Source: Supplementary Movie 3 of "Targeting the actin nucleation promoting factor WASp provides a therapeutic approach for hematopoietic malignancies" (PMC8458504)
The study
The authors test a small molecule, SMC #13, picked by computer screening for predicted binding to WASp, an actin regulator found only in blood-lineage cells. They ask what it does to malignant and healthy human blood cells.

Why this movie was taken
It is the vehicle (DMSO) control of a migration assay; a companion movie shows cells given 40 µM SMC #13. The cells are primary non-Hodgkin's lymphoma cells (marginal B-cell lymphoma) from the blood of untreated patients, incubated 24 h with vehicle, then seeded on a chambered coverslip coated with ICAM-1 and SDF-1α and left about 30 min to settle. Single panel, transmitted-light DIC, 20× objective, no fluorescent marker. One frame every 5 s for 20 min; the printed clock runs 00:00 to 20:00 (min:s). Printed scale bar 20 µm. The coloured lines are overlaid tracks from automatic tracking (TrackMate), one trace per analysed cell; the paper does not say what the colours mean.

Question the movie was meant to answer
How, and how far, do these control cells move on the coated surface over 20 min?

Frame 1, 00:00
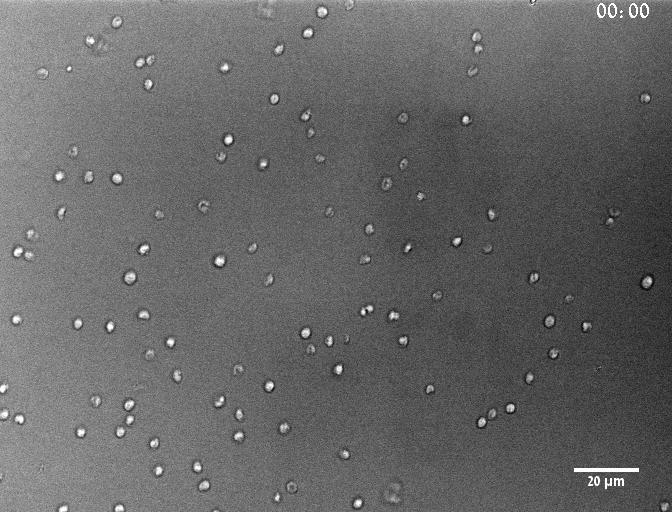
These are B lymphoma cells from patient blood, settled on a surface that imitates an activated vessel wall. In lymphocytes generally, SDF-1α signals through CXCR4 and Gi to switch the integrin LFA-1 into a state that grips ICAM-1. The same signalling drives Rac and Cdc42; Cdc42 opens WASp, which activates Arp2/3 to build the branched actin that pushes out a leading edge, while myosin II pulls up the rear. Here the cells received only DMSO, so WASp should be untouched, and the movie sets the baseline motility against which SMC #13 is judged. The coating is presumably uniform, so I would expect wandering in individual directions rather than a common heading.

At time zero the cells lie scattered, mostly single with a few close pairs, leaving room to crawl. Most are compact and round; some are oval or slightly angular, possibly early polarisation, but no long tail or broad lamella is resolved. Fainter, low-contrast cells among the bright ones may be flatter and better spread, or just at another focal height. One still frame cannot show who is adherent or motile, and no tracks exist yet. By the printed bar the cells measure only 3–4 µm, small for lymphocytes, so I will judge distances in cell diameters.

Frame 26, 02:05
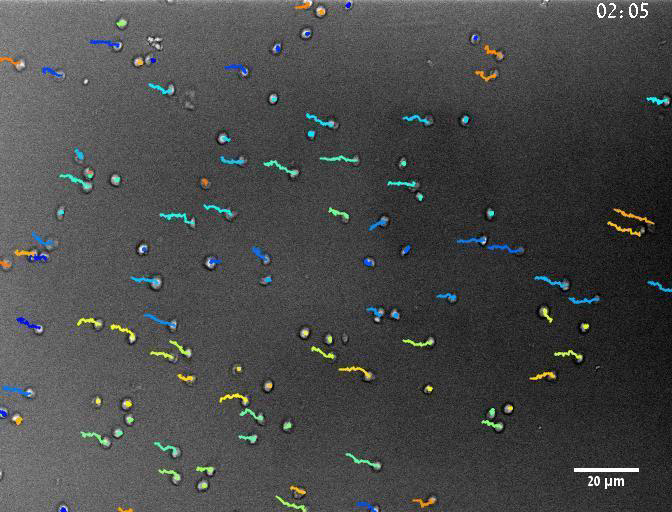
Many of the lymphoma cells are now travelling, but mostly toward the same side of the field, which goes against my expectation of individual headings. Their tracks lengthen steadily from the first half minute; the faster cells cover roughly three cell diameters in two minutes. Many others barely leave their starting points, often beside a mover, and at least one advances against the trend. Stage drift would have shifted them all alike, so cells must differ in grip or motility.

The shared heading needs a directional cue: perhaps uneven SDF-1α or ICAM-1, or a slow current pushing weakly held cells. Wavy paths and unequal speeds fit LFA-1 bonds forming and releasing, but loosely tethered cells nudged by fluid could do the same. The movers stay compact, with no clear lamella or tail, so actin-driven crawling is plausible but unproven. Bright and faint cells both travel, so contrast does not mark the motile ones.

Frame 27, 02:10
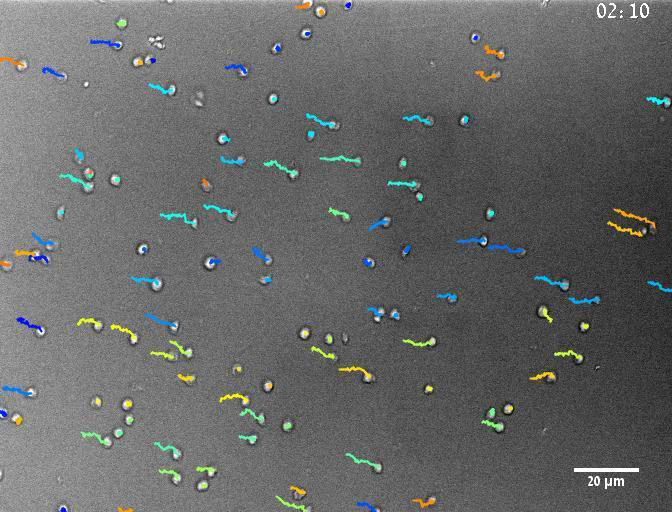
Over these five seconds the lymphoma cells continue as before: most movers gain only a small fraction of a cell diameter in the established direction, while many neighbours stay put. One cell that had hardly left its start shifts by roughly a third of a diameter, which could be an adhesive bond letting go, though one step is weak evidence.

The more telling change is in the untracked material. A faint, blurred clump, probably floating debris or a damaged cell, travels more than half a cell diameter the same way, well ahead of any nearby cell, and a small fleck elsewhere also drifts with the trend. Other debris stays fixed, presumably stuck to the coating. This strengthens the slow-current explanation for the shared heading: fluid may be carrying loose particles and nudging cells that LFA-1–ICAM-1 bonds hold back. It does not exclude active crawling, especially as the against-trend cell has not been swept back.

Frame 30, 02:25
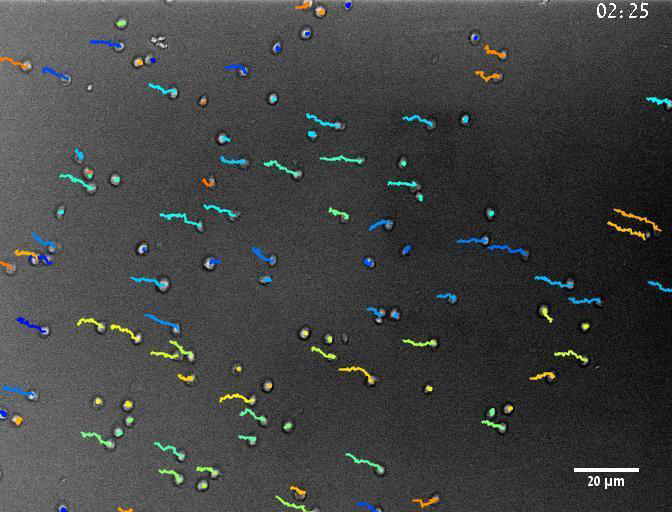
A lymphoma cell appears to have just landed. The blurred clump I took for debris or a damaged cell sharpens within 5–10 s into a compact round cell, and a track now begins on it, so that reading was probably wrong. As it comes into focus it slows: it covers under half a diameter in 15 s, having moved more than that in the previous 5 s. Fluid moves more slowly close to a wall, so sinking alone could brake it; LFA-1 catching ICAM-1 could add grip, but it is still edging along the common heading, so it is not firmly arrested.

The rest of the population continues unevenly. Movers gain about a quarter to two-thirds of a diameter, while many neighbours and the against-trend cell hold position. A small fleck again drifts with the movers, so a weak current remains a good explanation for the shared direction, with adhesion probably deciding which cells resist it.

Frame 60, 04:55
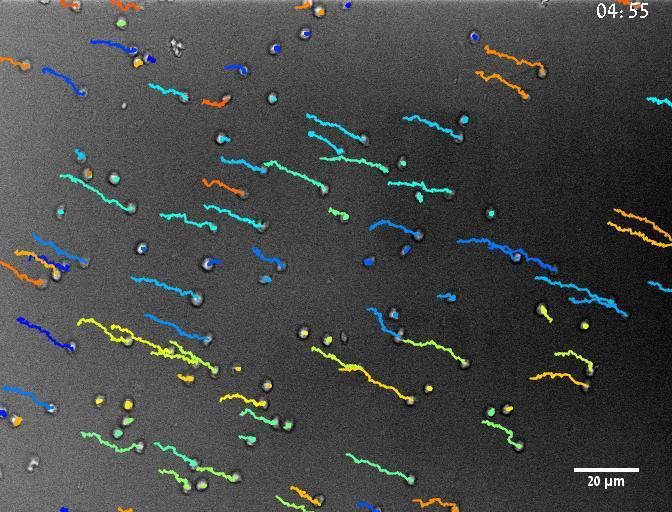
The lymphoma cells' shared heading has turned. Movers that first travelled straight across the field now angle off to one side in widely separated places, leaving bent tracks, while anchored neighbours hold position. A fixed SDF-1α or ICAM-1 pattern would not readily redirect distant cells together, so a slow current that has changed direction fits better. An untracked fleck much smaller than a cell travels about three to four diameters along the new heading, as far as many movers, and an irregular clump also shifts that way. Much of this net displacement is therefore probably passive drift, although crawling may add to it.

Adhesion seems to switch in both directions. Several nearly stationary cells set off mid-interval and cover about three diameters, consistent with LFA-1–ICAM-1 bonds letting go; a few earlier movers stop, as if gripping again. The against-trend cell stays anchored. No leading edge or tail is resolved, so track length alone cannot be read as WASp-driven migration.

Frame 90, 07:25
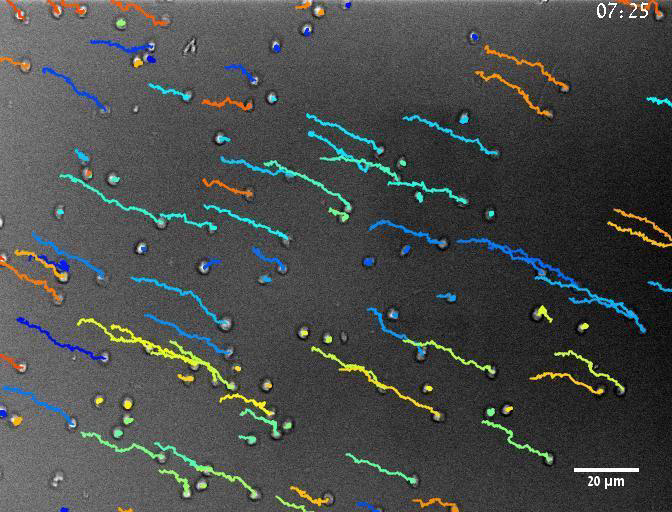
The lymphoma cells are still split between anchored and travelling, with the oblique heading taken up earlier now persisting. Most movers gain about two to three diameters in two and a half minutes, close to their earlier average, while new cells enter from the upstream edges. Some former movers barely advance, as if they had gripped the coating; another, slow at first, sets off late. The against-trend cell shifts about half a diameter without being swept away, so its grip holds.

An irregular, untracked clump, probably debris, travels as far as many cells along the same heading, pausing and restarting on the way. Another clump turns and creeps about one diameter, then stops. This strengthens passive drift, and it weakens my earlier reading of stops and starts as LFA-1–ICAM-1 bonds switching, since nonspecific sticking could produce them too. The clearest biological difference so far is probably adhesion strength; WASp-driven crawling remains unproven.

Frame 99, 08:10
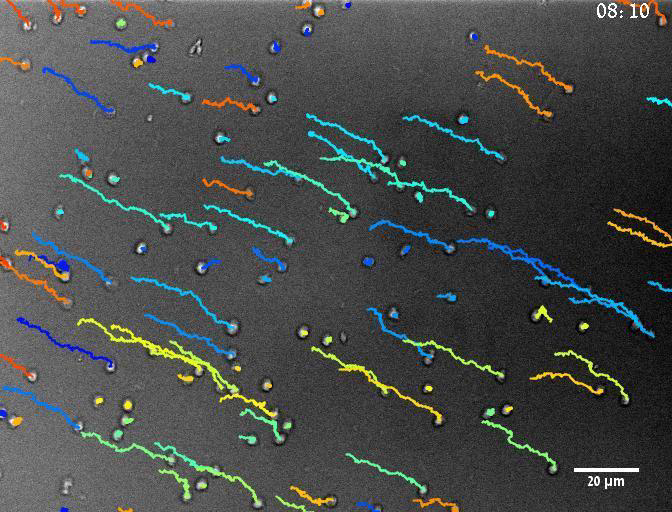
The lymphoma cells keep their two-state behaviour, and nothing suggests a switch into polarised crawling. Most movers gain about half to just over one cell diameter in 45 s along the same oblique heading, matching their earlier pace, while anchored neighbours stay put and a cell drifts in at the upstream edge. Several cells with long tracks barely advance, so they are probably held for now, by LFA-1–ICAM-1 bonds or by nonspecific sticking.

A small untracked fleck outruns most cells, covering about one and a half diameters along the same line, and two irregular clumps shift by roughly half to one diameter in broadly the same direction. Passive transport alone could therefore supply the cells' net displacement, with contact to the coating slowing them. The against-trend cell still resists being swept downstream; its tiny upstream shift is close to positional jitter. It remains the better candidate for active, possibly WASp-dependent movement, though no protrusion is resolved.

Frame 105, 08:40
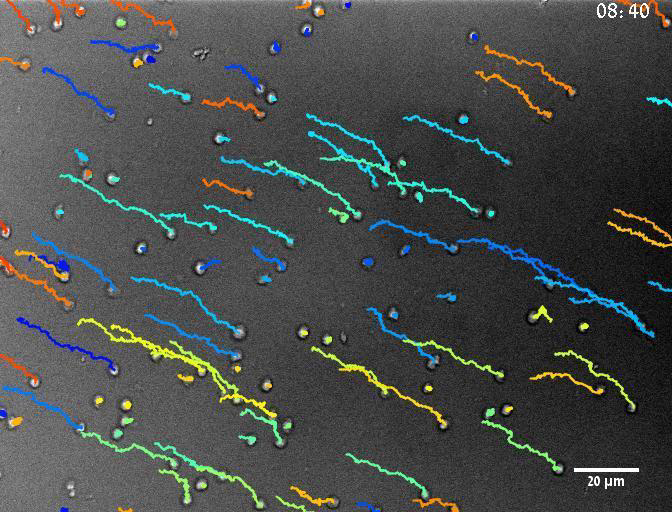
The lymphoma cells still divide into anchored and travelling groups. Many movers gain about half to three-quarters of a diameter in 30 s on the oblique heading, while several long-tracked cells stall, having lost speed without turning. Some cells in the downstream half of the field creep for the first 10–15 s and make most of their gain afterwards, which suits weak contacts that hold, then release.

An untracked clump gives a useful clue: it swings from roughly upright to nearly flat while shifting about half a diameter downstream. Fluid drag on a particle caught at one point would pivot it this way, so weak flow plus intermittent sticking remains enough to explain the common motion.

One anchored cell whose track had already doubled back moves about a quarter to a third of a diameter upstream, while its nearest anchored neighbour stays still. That exceeds jitter and is hard to explain by drift, so active, perhaps WASp-dependent, movement is plausible here, though no protrusion is resolved.

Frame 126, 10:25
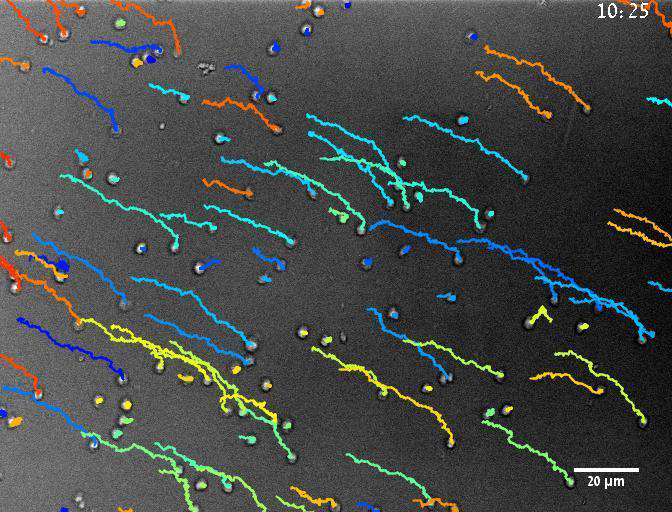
The lymphoma cells' common heading is still turning, gradually rather than in a jump. Movers across the field now travel about 45° off their first course, the steepest about 70°, and most gain about one to one and a half diameters in 105 s. That is near 0.75 diameter per minute, about a quarter slower than in the first minutes, so whatever carries them may be weakening, or the coating may be holding them more. An untracked clump among them travels over a diameter along an equally steep line, and another near the lower margin shifts about one diameter the same way. Cells and debris turning together again favours a wandering current over SDF-1α guidance, although crawling could still add to the drift.

Adhesion remains the clearest difference between cells: many hold position, and two or three with long tracks stay stalled through the change of heading. The doubled-back cell shifts about half a diameter, mostly across the drift. It has kept up this slow creep, about a third of a diameter per minute, since about 06:30 along a line of its own, which simple passive transport would not give. No protrusion is resolved, so WASp's contribution remains unproven.

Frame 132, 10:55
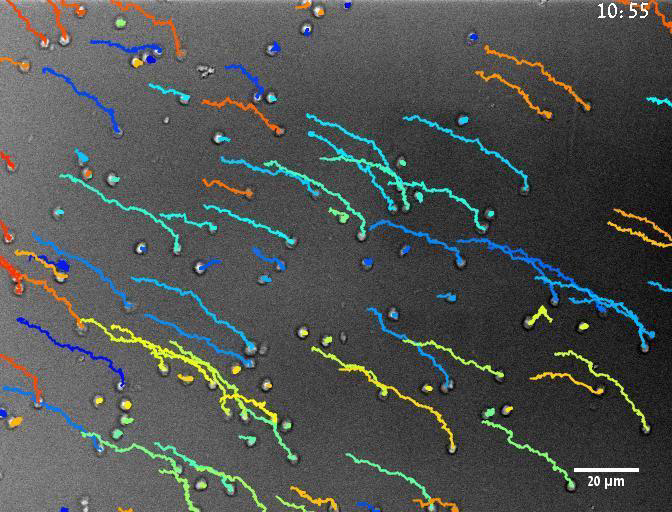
The lymphoma cells' common heading barely changes in these 30 s: most movers still travel roughly 45° off their first course, and only the steepest approach a right angle to it. Most gain a third to two-thirds of a diameter. The fastest, high in the downstream half, covers about one diameter nearly straight across its old path, and one long-tracked cell even edges slightly back. Others with equally long tracks stay stalled, so the uneven grip persists. A touching pair shifts along the new heading while still together.

Debris no longer gives one simple answer. Two irregular clumps shift roughly with the cells, but a small fleck moves more than half a diameter almost the opposite way. So small a particle jitters thermally: its displacements over 30 s scatter by about a third of a diameter around its downstream drift. One backward excursion is therefore weak evidence for a return flow.

The doubled-back cell barely moves, adding nothing for active migration. With no protrusion resolved, WASp-driven crawling is still unproven.

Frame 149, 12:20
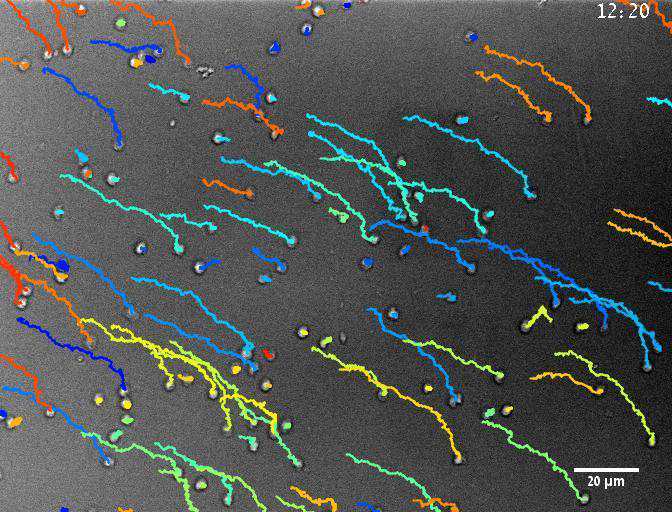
Freshly settling lymphoma cells are still joining the surface population. Near the centre of the field, a blurred body becomes noticeable by about 11:40, sharpens into a compact round cell, and is tracked by 12:20. It shifts less than about a diameter over those 40 s, which suits slowing near the wall, perhaps with LFA-1 beginning to grip ICAM-1. Settling is therefore not complete 12 min into the recording, and some tracks begin with cells that have only just made contact.

Established movers gain about three-quarters to one and a half diameters in 85 s, near 0.7 diameter per minute, so they are clearly slower than in the first minutes. Some follow the oblique course while others continue steeply, and the touching pair still travels together. This suits a weak, uneven current. Many long-tracked cells remain stalled, so grip still separates the population.

The doubled-back cell edges about a third of a diameter sideways and slightly upstream, modestly supporting active movement. Without a resolved protrusion, WASp's part remains a guess.

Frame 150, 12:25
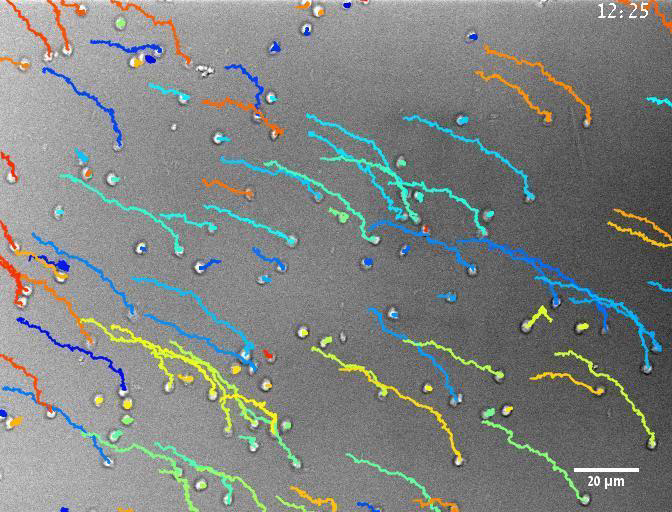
The lymphoma cells show no clear change of behaviour over these five seconds, and that suits slow, intermittent transport better than abrupt runs. Most movers shift by at most about a quarter of a diameter, roughly along the steeper heading, and such steps barely exceed tracking jitter. At the recent pace of about 0.7 diameter per minute, less than a tenth of a diameter would be expected now, so nothing suggests a burst of actin-driven crawling or a sudden release of adhesion.

The anchored cells stay put, including the doubled-back cell and the against-trend cell, so their grip still holds against whatever moves their neighbours. Neither cell adds evidence for active migration in this step. The whole field brightens at once, so the altered cell contrast should not be read as spreading or flattening. No leading edge or tail is resolved, and WASp's contribution remains unproven.

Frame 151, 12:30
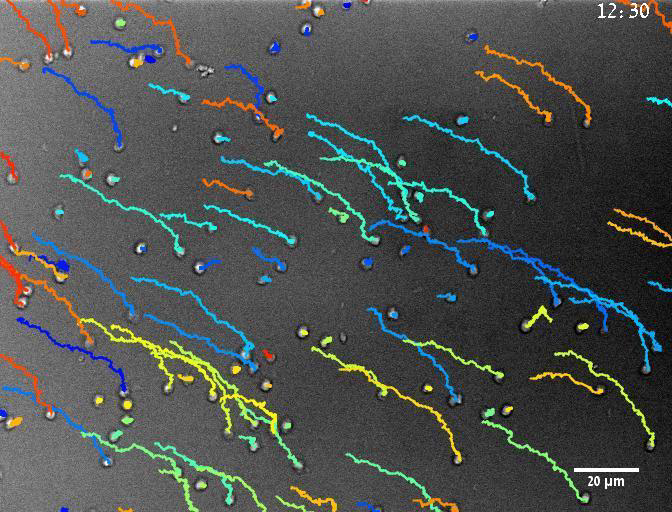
The lymphoma cells show no resolvable change of state over these five seconds: movers remain movers and anchored cells remain anchored. Most movers shift by no more than about a quarter of a diameter, a few of them along the steep heading, and steps this small are hard to separate from tracking jitter. No cell leaps free or visibly arrests, so there is no sign of LFA-1–ICAM-1 bonds suddenly releasing or catching.

The doubled-back and against-trend cells also hold position, adding nothing for or against active, WASp-dependent movement. The irregular clump near the upstream margin barely shifts either, so this interval does not test the current explanation.

The field dims again while the cells keep their compact outlines, which supports reading the previous brightening as illumination rather than spreading.

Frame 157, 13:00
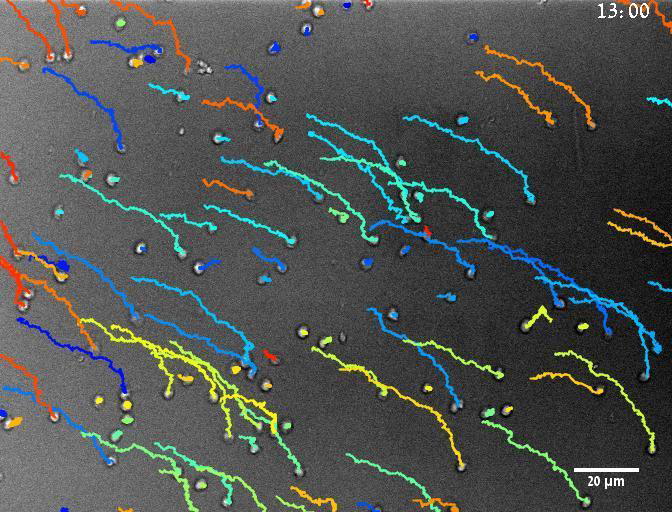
The lymphoma cells remain split between held and drifting, and the drifters regain a measurable pace: many gain about a third to three-quarters of a diameter in 30 s, in small steps rather than a burst. Their headings differ. Several near the downstream side go steeply across their first course, others keep the oblique line, and a few edge slightly backward as they descend. The touching pair again travels as a unit, by about two-thirds of a diameter.

An untracked fleck covers a similar distance along the oblique line, so passive transport in a weak, uneven current could still account for this pace without actin-driven crawling. Several cells with long tracks stay stalled close to movers, which suits local differences in grip, by LFA-1 on ICAM-1 or by nonspecific sticking.

The doubled-back and against-trend cells hold position. Their resistance shows adhesion but not migration, and no protrusion is resolved to implicate WASp.

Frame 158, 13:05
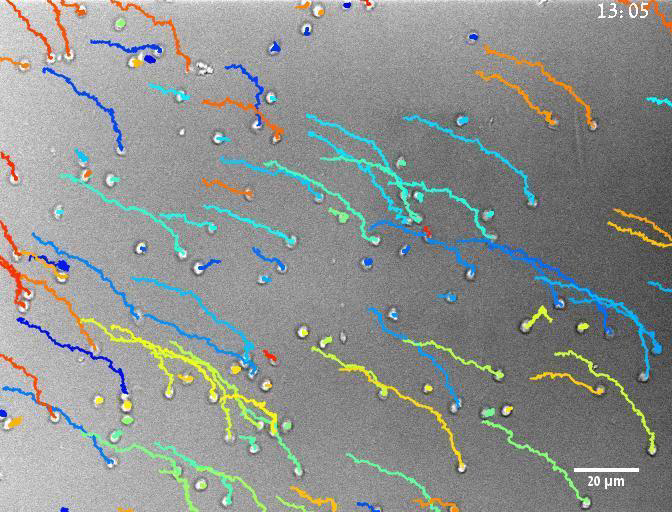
The lymphoma cells show no clear change of state over these five seconds. Most drifters advance by no more than about a fifth of a diameter, broadly along their recent headings and close to tracking jitter, while the doubled-back and against-trend cells hold position. No cell visibly breaks free or lands firmly, so LFA-1–ICAM-1 grip and weak transport probably continue as before.

One long-travelled mover in the upstream half now lies against, or almost against, an anchored cell directly in its path. The anchored neighbour has not visibly moved. What happens next could be informative: a passively carried cell might lodge there or slide around, although a crawling cell could do either too.

The whole field brightens again, so the cells' paler look reflects illumination rather than spreading. No leading edge or tail is resolved, and this step says nothing new about WASp.

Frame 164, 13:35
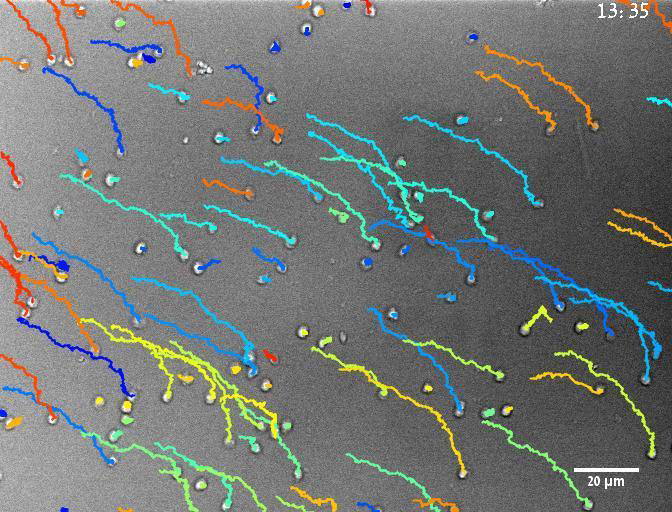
The test case flagged earlier has begun to resolve. The long-travelled mover that met an anchored cell has been deflected around it: its steep advance stops, and over 30 s its track steps sideways by about two-thirds of a diameter along the anchored cell's upstream flank. The anchored cell does not shift, so its grip withstands the contact. Rolling or sliding past an obstacle suits a passively pushed cell, but a crawling lymphocyte could also steer around it.

Elsewhere the lymphoma cells remain divided. Many movers gain about a third to two-thirds of a diameter, mostly steeply, while one far downstream turns back almost to the original heading and covers about two-thirds. A small untracked fleck travels nearly a diameter on a steep course, whereas an irregular clump upstream stays put. Weak, uneven flow with variable sticking is therefore still enough to explain this pace. The doubled-back and against-trend cells hold position, and no protrusion is resolved to implicate WASp.

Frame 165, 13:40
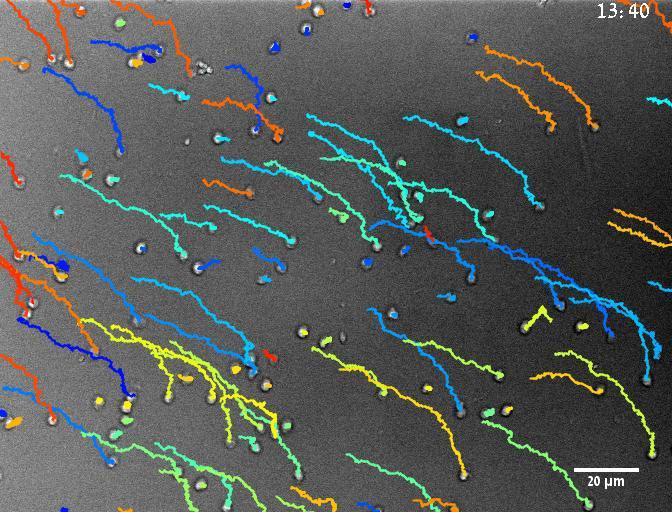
The lymphoma cells show no resolvable change of state over these five seconds. The most mobile advance by no more than about a fifth of a diameter, mostly along their steep headings, and many tracks gain nothing measurable. At the recent pace of a third to two-thirds of a diameter in 30 s, about a tenth would be expected, so there is no sign of a crawling burst or of adhesions suddenly letting go.

The deflected mover now rests beside the anchored cell it met, and neither shifts. It has not yet cleared the obstacle, so my "rolling or sliding past" was premature: it moved sideways along its neighbour and may be lodged there, held by its own contact with the coating or by the other cell. The doubled-back and against-trend cells also hold position.

The field dims again, so the changed contrast is illumination rather than spreading. WASp's contribution remains untested by this step.

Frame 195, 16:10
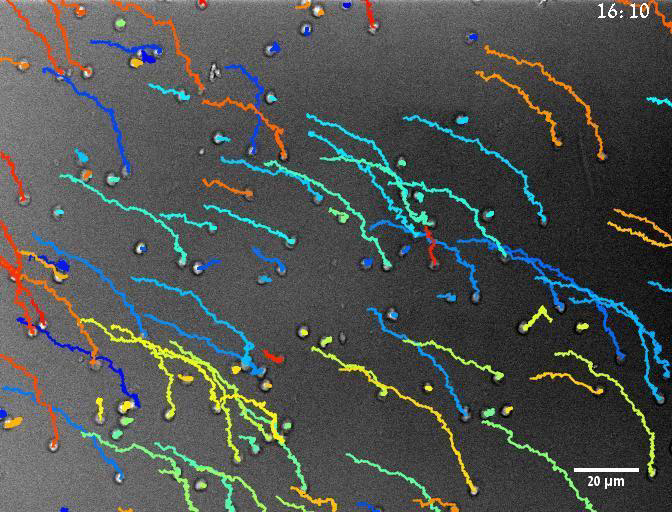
The lymphoma cells' common heading has settled on a steep line, about 50–55° off their first course, with only the steepest nearing a right angle. Most movers gain about one and a half to two diameters in 150 s, with no burst, while stalled long-tracked cells nearby barely advance. One long-held cell in the group nearest the deflected mover lets go around 13:45–14:30, slipping a first diameter along the steep heading. It pauses for about half a minute and then moves on, as expected if its LFA-1–ICAM-1 or nonspecific bonds fail one after another and it is carried away.

The deflected mover pauses until about 14:50 and then slips about a diameter along the flank of the anchored cell, which shifts little if at all, so its lodging was temporary. An untracked fleck travels about one and three-quarter diameters obliquely, and an irregular clump swings upright while shifting about one diameter. Drag with intermittent sticking therefore still explains most of the motion.

The doubled-back and against-trend cells hold position. No protrusion is resolved, so WASp-driven crawling remains unproven.

